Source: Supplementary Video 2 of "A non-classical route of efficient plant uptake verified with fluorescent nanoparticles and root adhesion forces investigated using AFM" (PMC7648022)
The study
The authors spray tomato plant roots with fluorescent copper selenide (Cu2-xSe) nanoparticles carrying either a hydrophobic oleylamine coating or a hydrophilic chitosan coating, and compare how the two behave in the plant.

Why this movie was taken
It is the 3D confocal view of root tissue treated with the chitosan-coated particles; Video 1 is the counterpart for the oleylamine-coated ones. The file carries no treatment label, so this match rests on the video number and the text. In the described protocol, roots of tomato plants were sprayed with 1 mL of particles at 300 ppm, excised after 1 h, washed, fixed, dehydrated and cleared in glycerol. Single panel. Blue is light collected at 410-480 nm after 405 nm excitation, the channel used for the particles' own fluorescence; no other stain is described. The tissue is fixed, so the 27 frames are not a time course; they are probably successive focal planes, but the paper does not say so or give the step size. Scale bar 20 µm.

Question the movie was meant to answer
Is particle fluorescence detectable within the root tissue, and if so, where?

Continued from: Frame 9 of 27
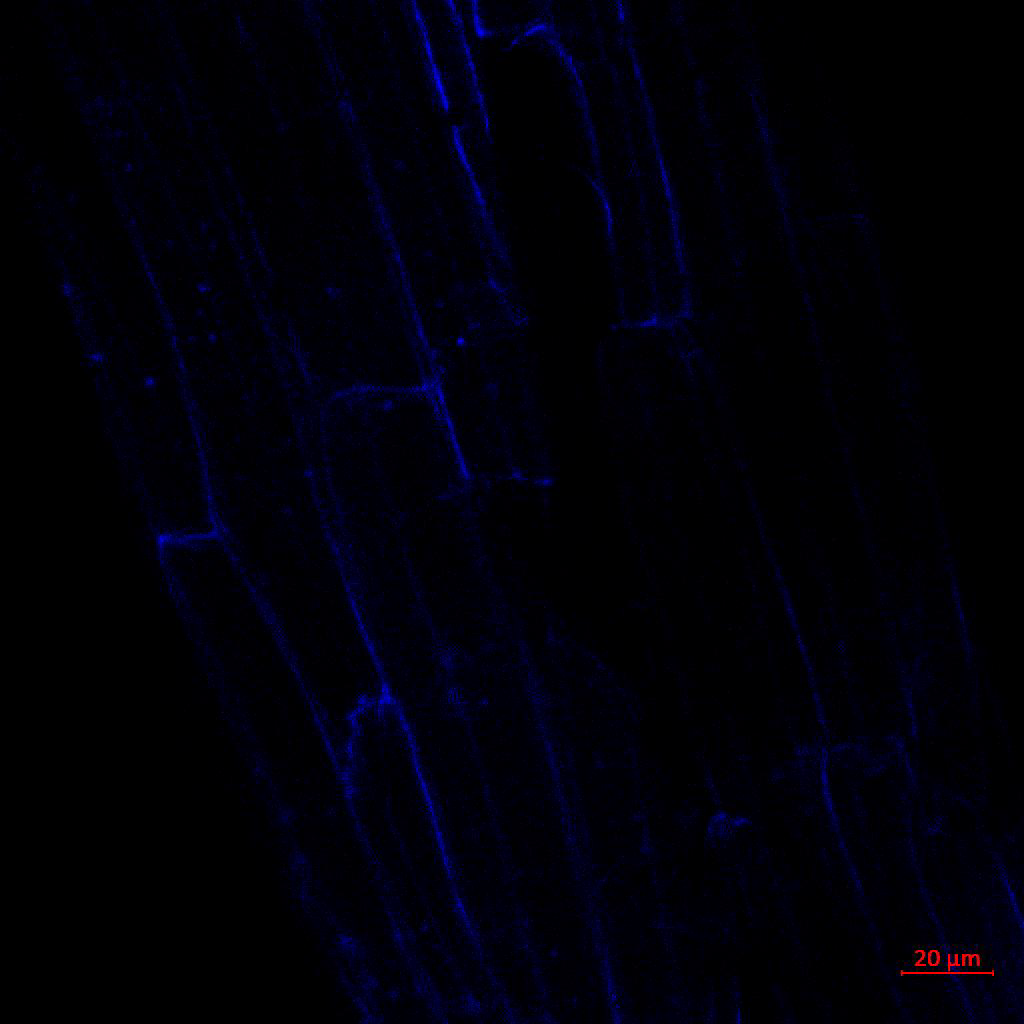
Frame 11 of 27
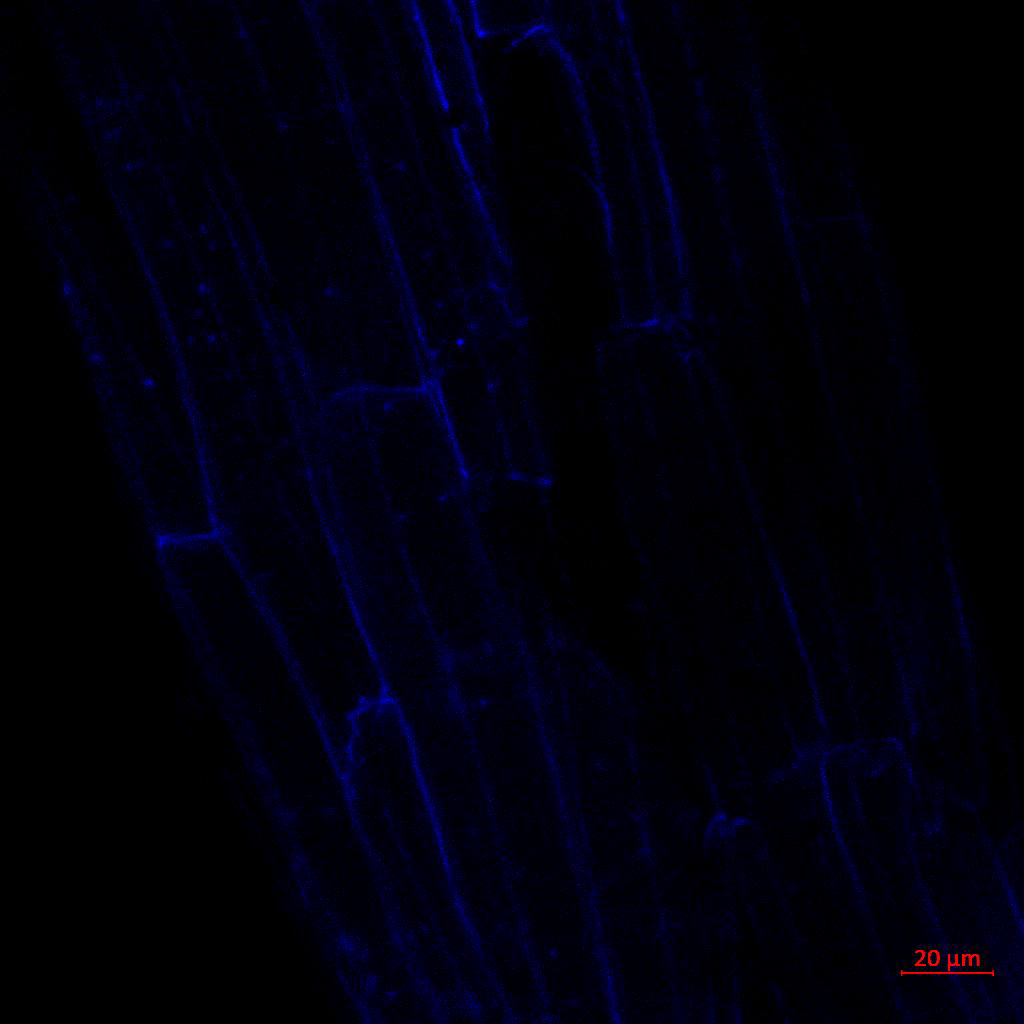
The fixed root's fine lengthwise lines are easier to follow in this smoother frame, though none is new. One runs down within the middle-file cell's outline, crossing below its cross wall, and others run through the outer files. They are probably walls of cells just above or below this section; some could instead be surfaces of shrunken protoplasts.

The middle-file cell's rounded shoulder and the straighter line outside it run down together and join in the strong side wall below. The two boundaries enclose a narrow wedge, a few micrometres wide at most, that closes lower down. A cell corner parting at an intercellular space would give this shape; a protoplast pulled from its wall remains possible.

The arched end near the root's edge keeps its steps, and the puncta by the central cross wall and at the edge stay in place. A slight haze in several files is too weak, and too easily autofluorescence or out-of-focus light, to show particles entering lumens.

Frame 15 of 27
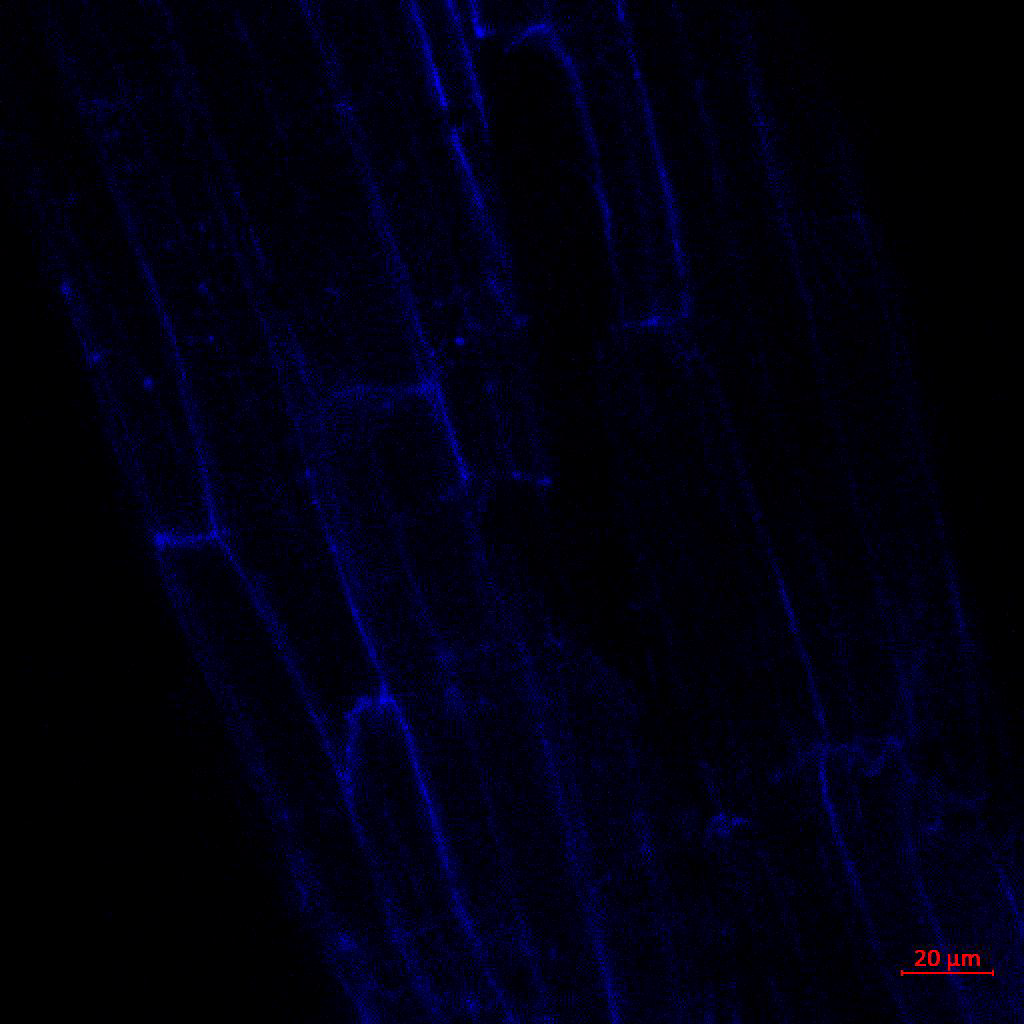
The fixed root keeps the same architecture across these five frames: the walls, the break in the wall beside the dark gap and the brightest puncta all stay in place. Small clusters would normally drop out of focus within a micrometre or so, and in the companion movie of the oleylamine-treated root, which does step through the tissue, puncta lose most of their brightness within about a dozen frames. Here they do not, so these frames most likely sample one depth repeatedly.

A cross wall on the opposite flank has a wavy, sagging outline between two side walls, as it has had since the start, resembling the arched end near the other edge. Slackening therefore affects more than one cell, as general turgor loss or shrinkage during fixation and dehydration would produce.

This frame is brighter and grainier than its neighbours, which hides the thinnest lines without any change in the tissue. Signal still follows cell borders, with lumens nearly dark; particles and autofluorescence remain unseparated.

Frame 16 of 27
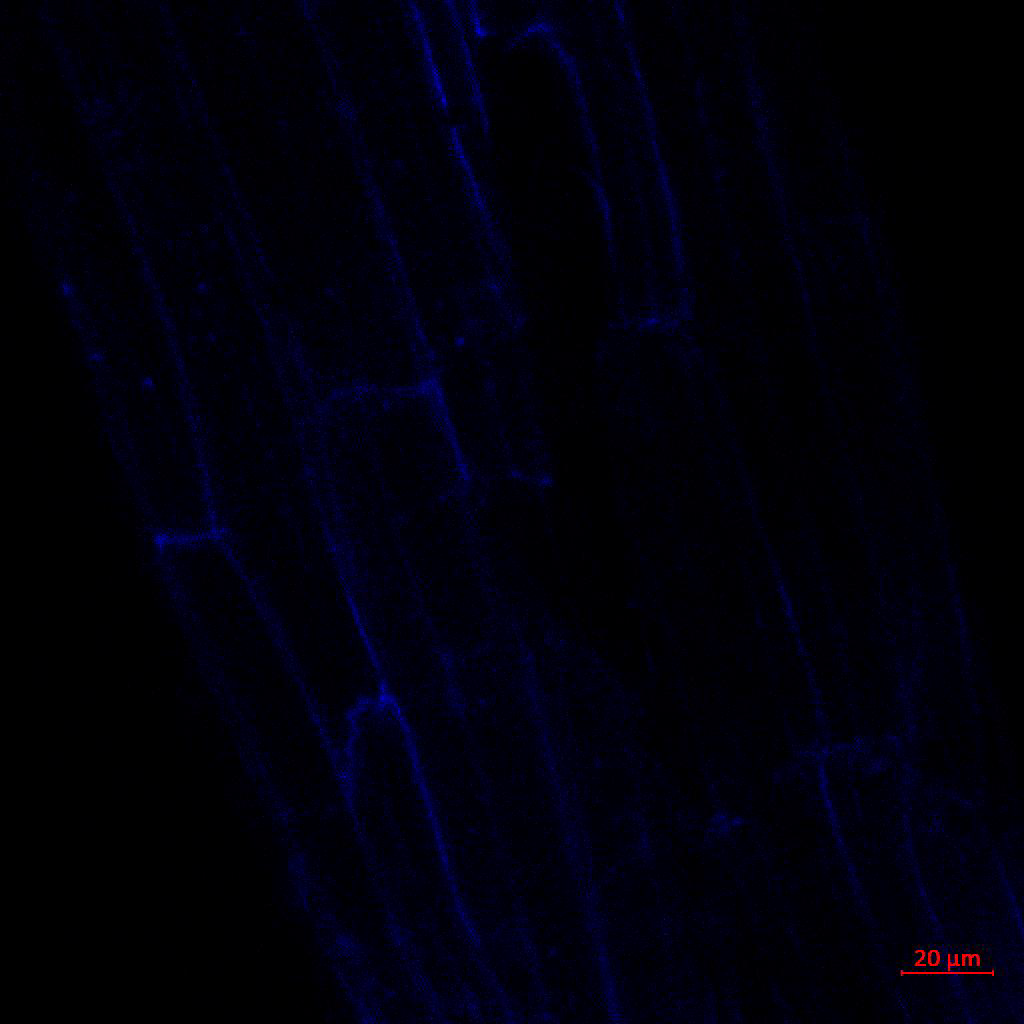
The fixed root keeps its layout in a dimmer, softer frame. Beyond the dark gap, the cell below the cross wall has faint rounded corners just beneath it, and a thin line runs lengthwise just inside the strong side wall above. Traces of both are present in earlier frames, so they are real, though each is barely above background in a single frame. A protoplast that shrank from its wall during fixation or dehydration would leave a rounded inner outline like this. A cell corner at an intercellular space would too, as would a curved wall from a neighbouring layer. The middle-file cell's rounded shoulder, still traceable, shows that more than one file has such corners.

The wavy cross wall on the far flank remains visible despite the softness. Walls and puncta dim together, which points to image level or focus rather than a local difference in particle content. The brightest puncta stay in place, and lumens remain nearly dark.

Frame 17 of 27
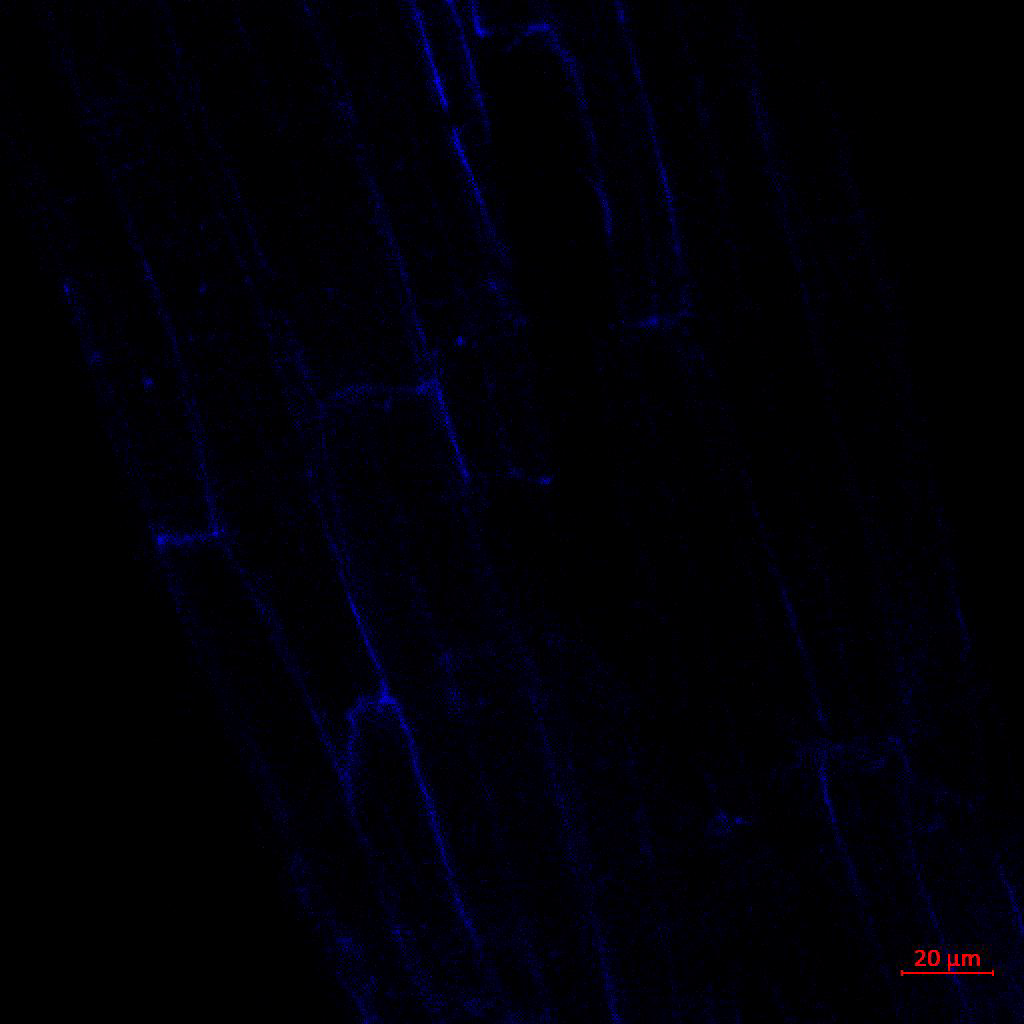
The fixed root's dark gap has a closed upper end: a thin partition joins the strong side wall to the top of the curved boundary. It has been there in earlier frames and shows even in this one, the dimmest so far. A cross wall there would fit the lumen of a long cell, but would equally fit an intercellular space bounded by neighbouring cells. The gap itself is about 20 µm wide and darker than the lumens of the files around it, so it is probably not just another cell cut at the same level. A short oblique line just beneath the partition could be a second layer, such as a retracted protoplast.

The faint outlines beyond the gap drop towards background with everything else. The stepped cell end near the root's edge persists.

Toward the far flank, a compact fluorescent group about 8 µm across keeps its place; in this dim frame it looks rounded, with a smaller body beside it. A crumpled cell end, phenolic deposit or particle cluster could look like this. Most lumens remain nearly dark, with the signal still at cell borders.

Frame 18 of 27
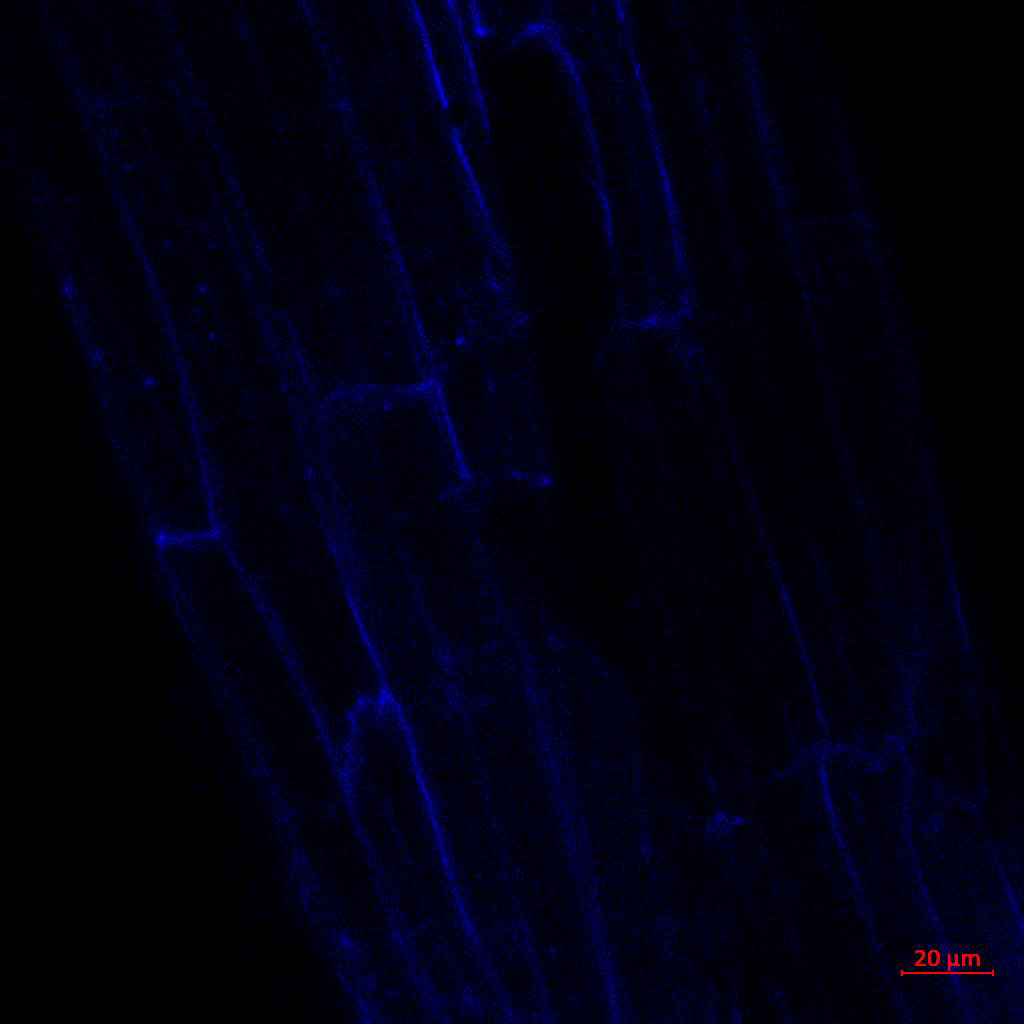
The fixed root brightens again as a whole, and its outer cell file can be followed on both sides: the outer wall runs below the short cross wall at the root's edge as a band broader and softer than the inner side walls, as expected if the root's curved surface meets this plane obliquely. The same band is present, less bright, in earlier frames. Signal does reach the surface, then, but walls, lumens and even the dark gap brighten together, so this does not show extra particles there.

The partition capping the dark gap persists under the haze, so the gap's upper end stays closed; whether the gap is a cell lumen or a space remains open.

On the far flank, the sagging cross wall and the compact group near it stay in place, supporting slackened cell ends in more than one part of the root. The root's inner walls still outshine its surface, and lumens stay far darker than the walls.

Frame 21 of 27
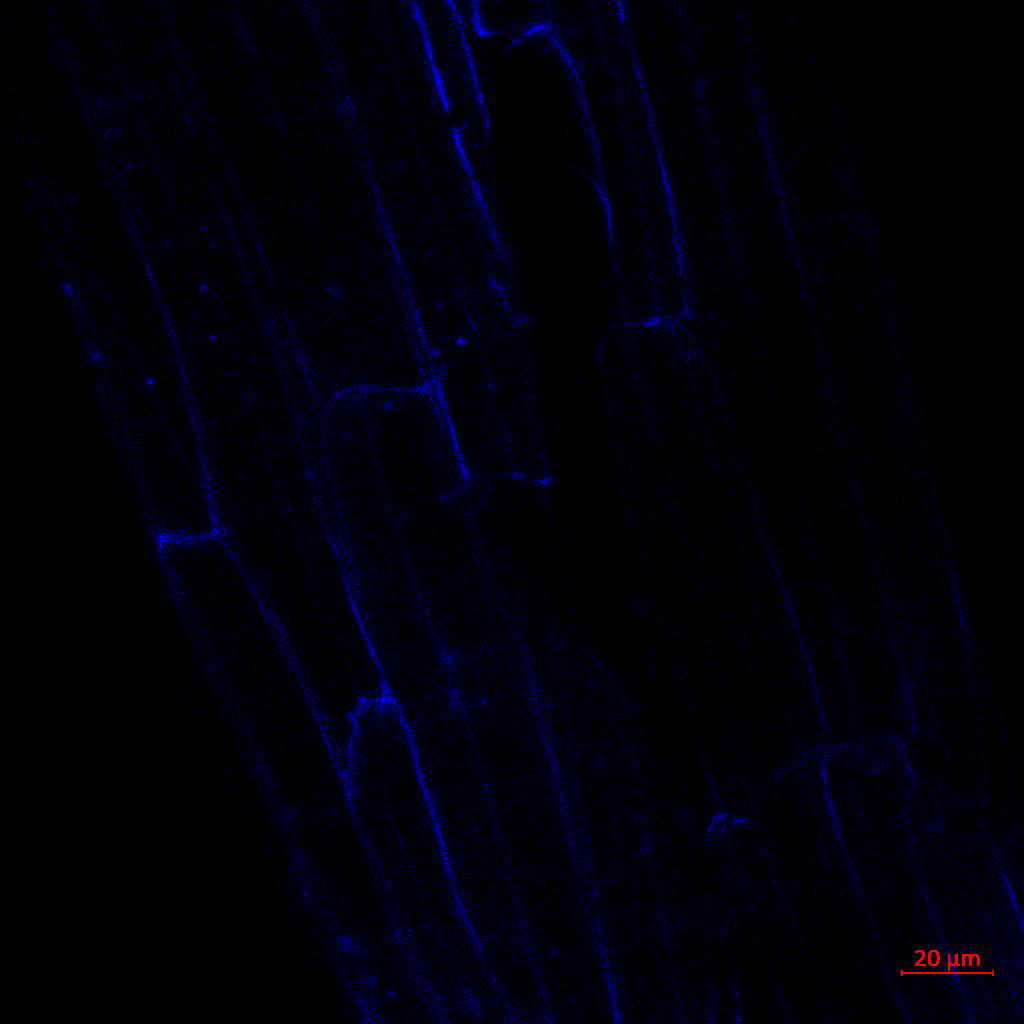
The fixed root's slackened cell ends are easier to read as the haze drops again and the view returns to one much like the first frame. Inward from the far flank's sagging cross wall, the compact group resolves into a small hook of fine curved lines, roughly 8 µm across, as a pleated end wall or crumpled protoplast surface would look. It occupies the same place and shape as in earlier crisp frames. The sagging wall seems to have a straighter upper line with a bowed one beneath it. Two layers could explain that, such as a wall and a shrunken protoplast, but so could a single tilted wall.

At the break in the strong side wall beside the dark gap, a short faint curve reaches toward the neighbouring wall. The break may therefore mark a junction or cell end, which weakens the pit-field idea.

Puncta in the outer files sharpen at their old positions as haze falls, so focus or image quality accounts for this. Lumens remain nearly dark.

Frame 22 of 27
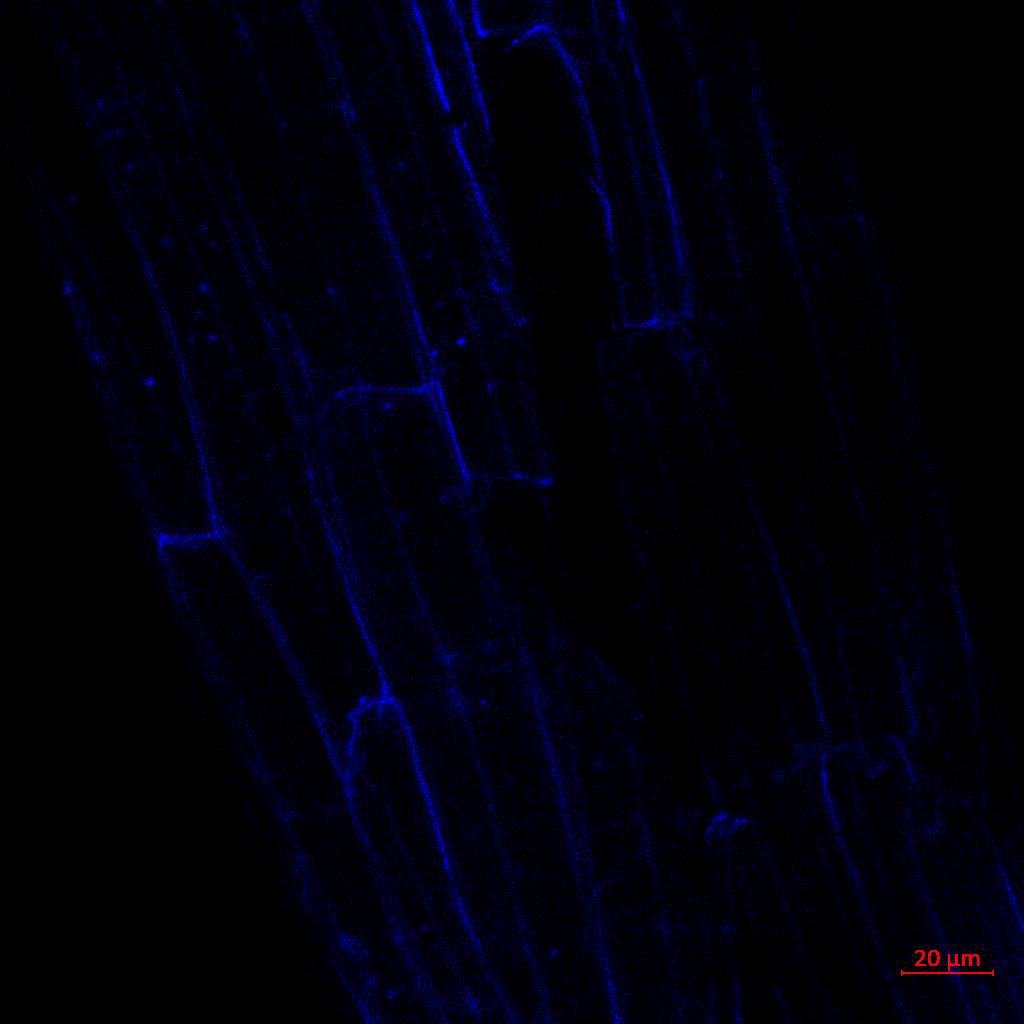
The fixed root shows two layers beside one of its strongest side walls. Just below the middle-file cell's cross wall, this wall consists of two lines about 1.6 µm apart with a dimmer seam between them, a doubling also visible in earlier crisp frames. Farther down they merge into one. Neighbouring plant cells each lay down their own wall, joined by a middle lamella, but a shared primary wall is usually much thinner than this separation. The lines are therefore better read as two walls parting around a narrow space, a wall with a membrane or protoplast pulled off it, or one wall overlapped by another just above or below. Because the seam need not be the middle lamella, the doubling does not tell us whether particles bind pectin there.

On the far flank, the sagging cross wall keeps its dip, looking broken into short oblique pieces in this grainy frame; slack folding still fits. The hooked group keeps its fine creases. Puncta persist and lumens remain nearly dark.

